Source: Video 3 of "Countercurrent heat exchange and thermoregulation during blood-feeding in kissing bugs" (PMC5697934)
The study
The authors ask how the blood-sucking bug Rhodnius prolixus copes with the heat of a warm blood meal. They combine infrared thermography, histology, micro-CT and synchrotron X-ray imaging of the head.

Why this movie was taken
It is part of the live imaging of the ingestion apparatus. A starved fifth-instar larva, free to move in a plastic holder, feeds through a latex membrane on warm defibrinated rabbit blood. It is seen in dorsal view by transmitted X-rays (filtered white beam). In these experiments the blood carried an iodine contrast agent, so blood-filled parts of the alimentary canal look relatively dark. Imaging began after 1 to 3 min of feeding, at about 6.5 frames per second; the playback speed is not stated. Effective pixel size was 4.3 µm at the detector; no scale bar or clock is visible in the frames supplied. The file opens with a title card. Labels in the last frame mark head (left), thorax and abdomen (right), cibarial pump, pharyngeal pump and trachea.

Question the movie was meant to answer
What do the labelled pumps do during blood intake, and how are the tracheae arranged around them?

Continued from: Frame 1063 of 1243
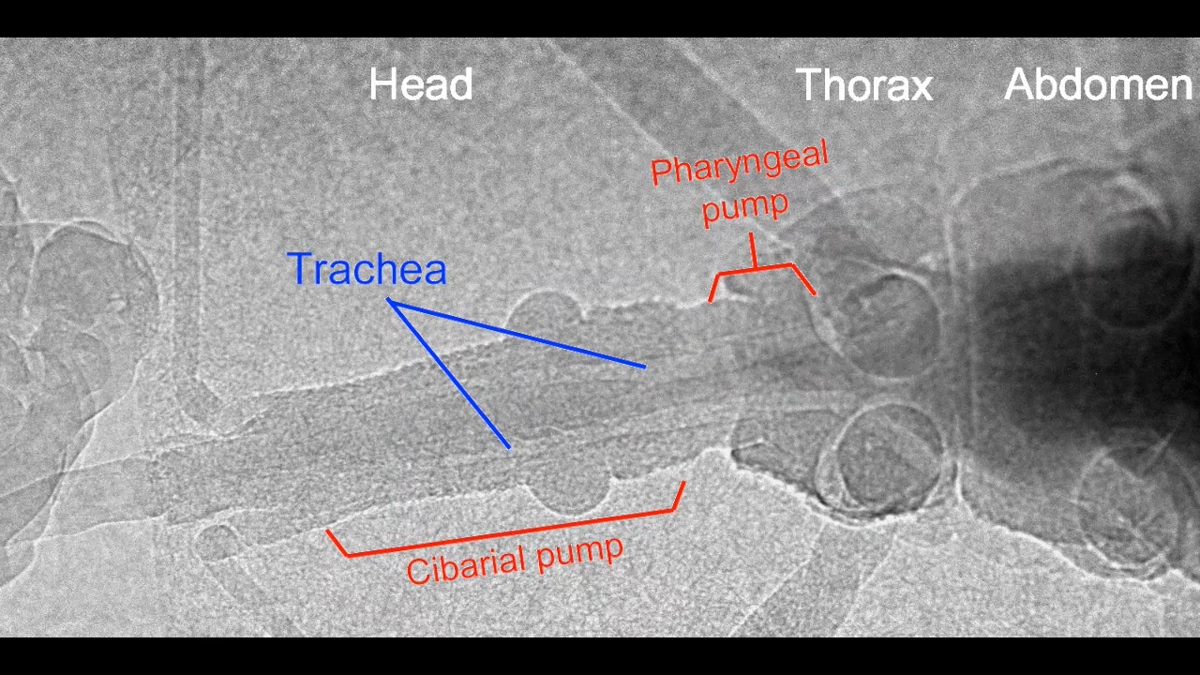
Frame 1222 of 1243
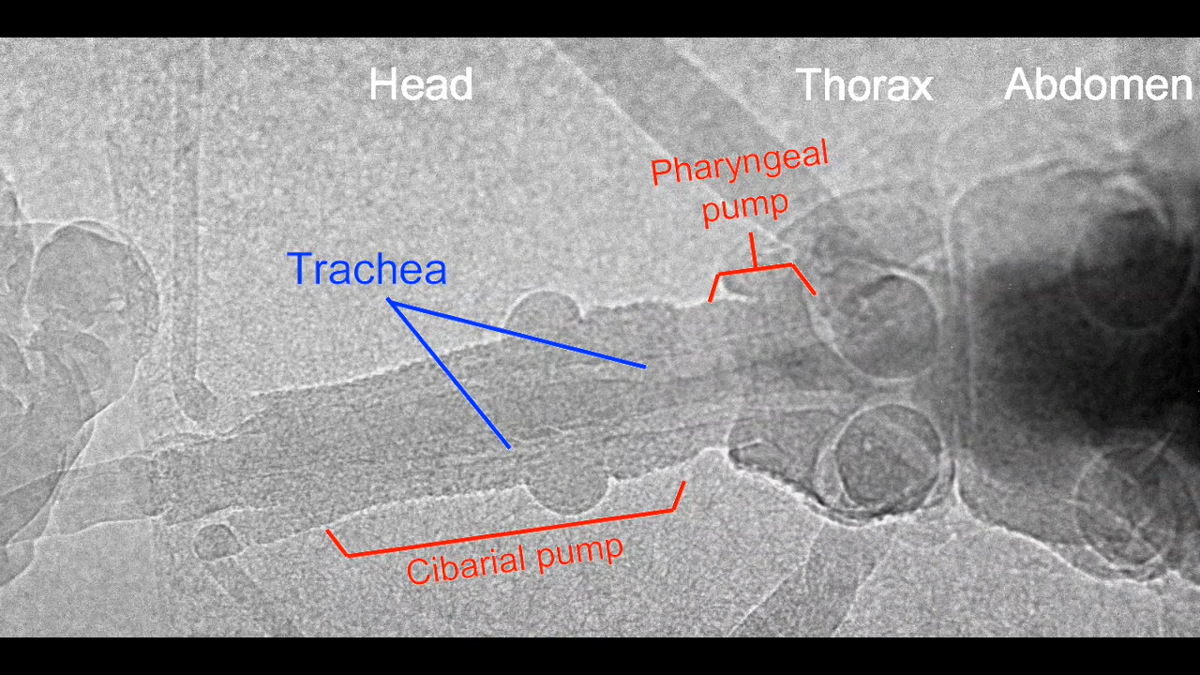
The larva's anterior midgut repeats its contraction in the usual order. The front refills early on, the leading zone between the first leg bases pales toward mid-interval, the flanks follow, and the core then recedes toward the abdomen. The front has largely refilled again by the end. The leg bases hold still during each step, so the wall of the gut is the likeliest source, and the repeat keeps to about 4 s. Net filling still cannot be read.

The cibarial midline fills about eight times in 34 images, an apparent 1.6 per second, and the canal leading to the pharyngeal pump remains on average denser when the cibarium is pale. Continued alternating transport is therefore supported. The pharyngeal band is thin and only slightly variable, and gives little sign of a separate stroke.

The tracheae remain open along both sides of the canal. Their closeness suits oxygen supply to the pump muscles, but heat exchange cannot be inferred from it.

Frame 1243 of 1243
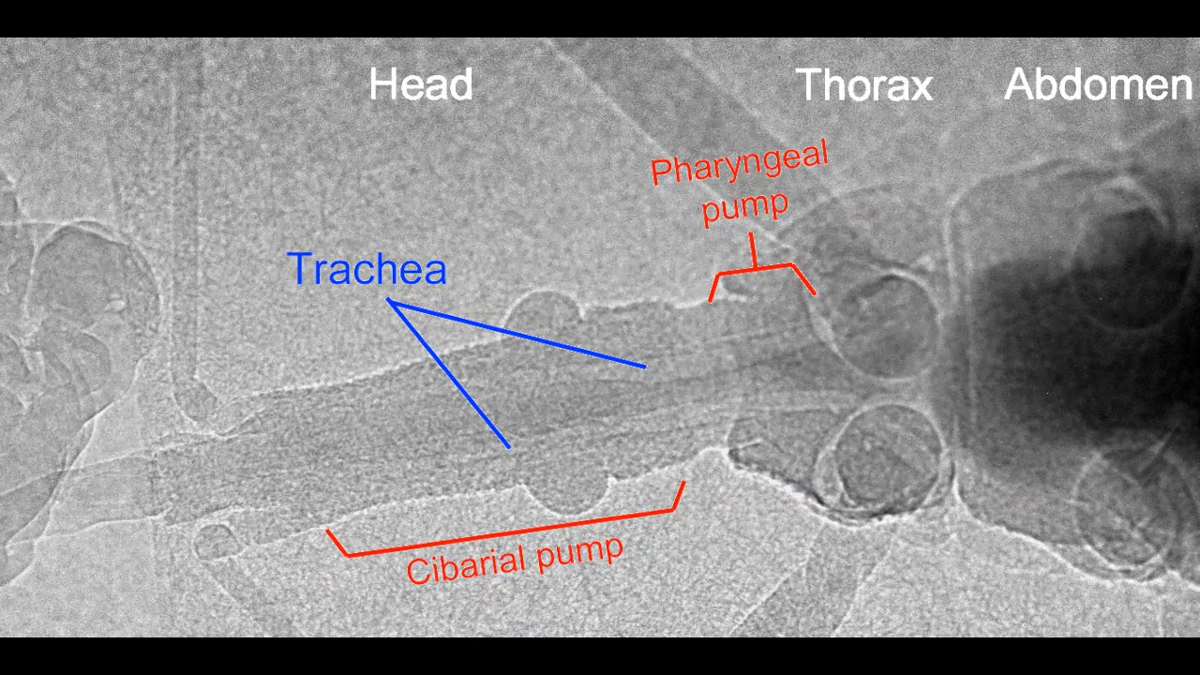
The larva is still feeding when the movie ends. Its cibarial midline completes about one cycle in the last five images and is fairly full in the final one. The pharyngeal band stays thin.

The anterior midgut is starting another contraction. Its leading zone between the first leg bases pales while the dense core behind keeps its place and gains a sharper edge, as at the start of earlier contractions. The leg bases hold still, so the gut wall is again the likeliest cause. The movie stops before the core recedes.

The tracheae remain open beside the canal. Taken together, the images show a cibarial pump that fills and empties rhythmically, a canal behind it that fills mostly in alternation, and slower contractions that carry blood back through the anterior midgut, between paired lengthwise tracheae. The true stroke rate could be higher than it appears, the pharyngeal pump's own contraction is not separated from passive filling, and heat exchange is not tested.

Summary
The *Rhodnius* larva feeds with a suction system inside a rigid head. From other work, dilator muscles lift the flexible dorsal wall of the cibarial pump, and its recoil drives blood back toward the pharynx and midgut. After the title card, frames 121 to 1243 hold about 244 X-ray images, each shown for about 4.6 frames; at 6.5 images per second that is about 37 s of feeding. The cibarium darkens and pales about 65 times, at an apparent 1.9 per second early and 1.6 late, while the head capsule makes no stroke. The canal leading to the pharyngeal pump fills mostly in alternation with it. The anterior midgut contracts from its neck end backward, about every 3 s at first and every 4 s later (neck end palest near frames 136, 223, 313, 418, 535, 649, 775, 889, 1009 and 1132); the core recedes about a second later. Net filling cannot be measured. Paired tracheae stay open. The body creeps forward by about 3% of the head's length over the movie.

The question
The movie answers much of this. The cibarial pump fills and empties along its whole length together, most strongly toward the rear (for example pale at 640, dense at 646). The canal behind it, entering the pharyngeal pump, is dense when the cibarium is pale, so blood is probably handed on alternately. The wider pharyngeal band barely changes with each stroke and varies more slowly, thinning near 415 and thickening near 460 and 570. Whether the pharyngeal pump contracts actively is not distinguished from passive filling. At three to four images per cycle the exact delay is unresolved, and strokes near 4.6 to 4.9 per second would look the same. Air-filled tracheae run lengthwise on both sides of the cibarium, past the pharyngeal pump toward the thorax. Depth and fine branching are lost here; a companion three-dimensional reconstruction shows two large tracheae with finer branches around the pump. Oxygen supply and heat exchange are not tested.

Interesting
1. The apparent pumping rate falls from about 1.9 to 1.6 per second. The pump may slow as the gut fills, but if true strokes are faster than half the imaging rate, the same change would mean speeding up. Confidence in the change is fair, in its direction low. Imaging at 30 or more images per second, or recording the pump muscles electrically, would decide.

2. Midgut contractions run one way, from the neck end through the flanks to the core, with one flank paling before the other, and the front refills behind them. This looks like peristalsis carrying blood backward during intake. Confidence in the order is high, in the cause moderate, since haemolymph pressure or other muscles could contribute. The pharyngeal band thickens as the front refills in several early cycles, which may link swallowing to gut relaxation. Wider imaging with gut-muscle recordings would test both.

3. The tracheae stay open but their outlines shift sideways by less than one pixel with each cibarial cycle, while the head edge does not. Pump wall and muscles probably nudge them; their cuticular walls may resist collapse. Confidence is moderate, as vertical narrowing would be missed. Faster side-view imaging of tracheal diameter against pump phase would test it.

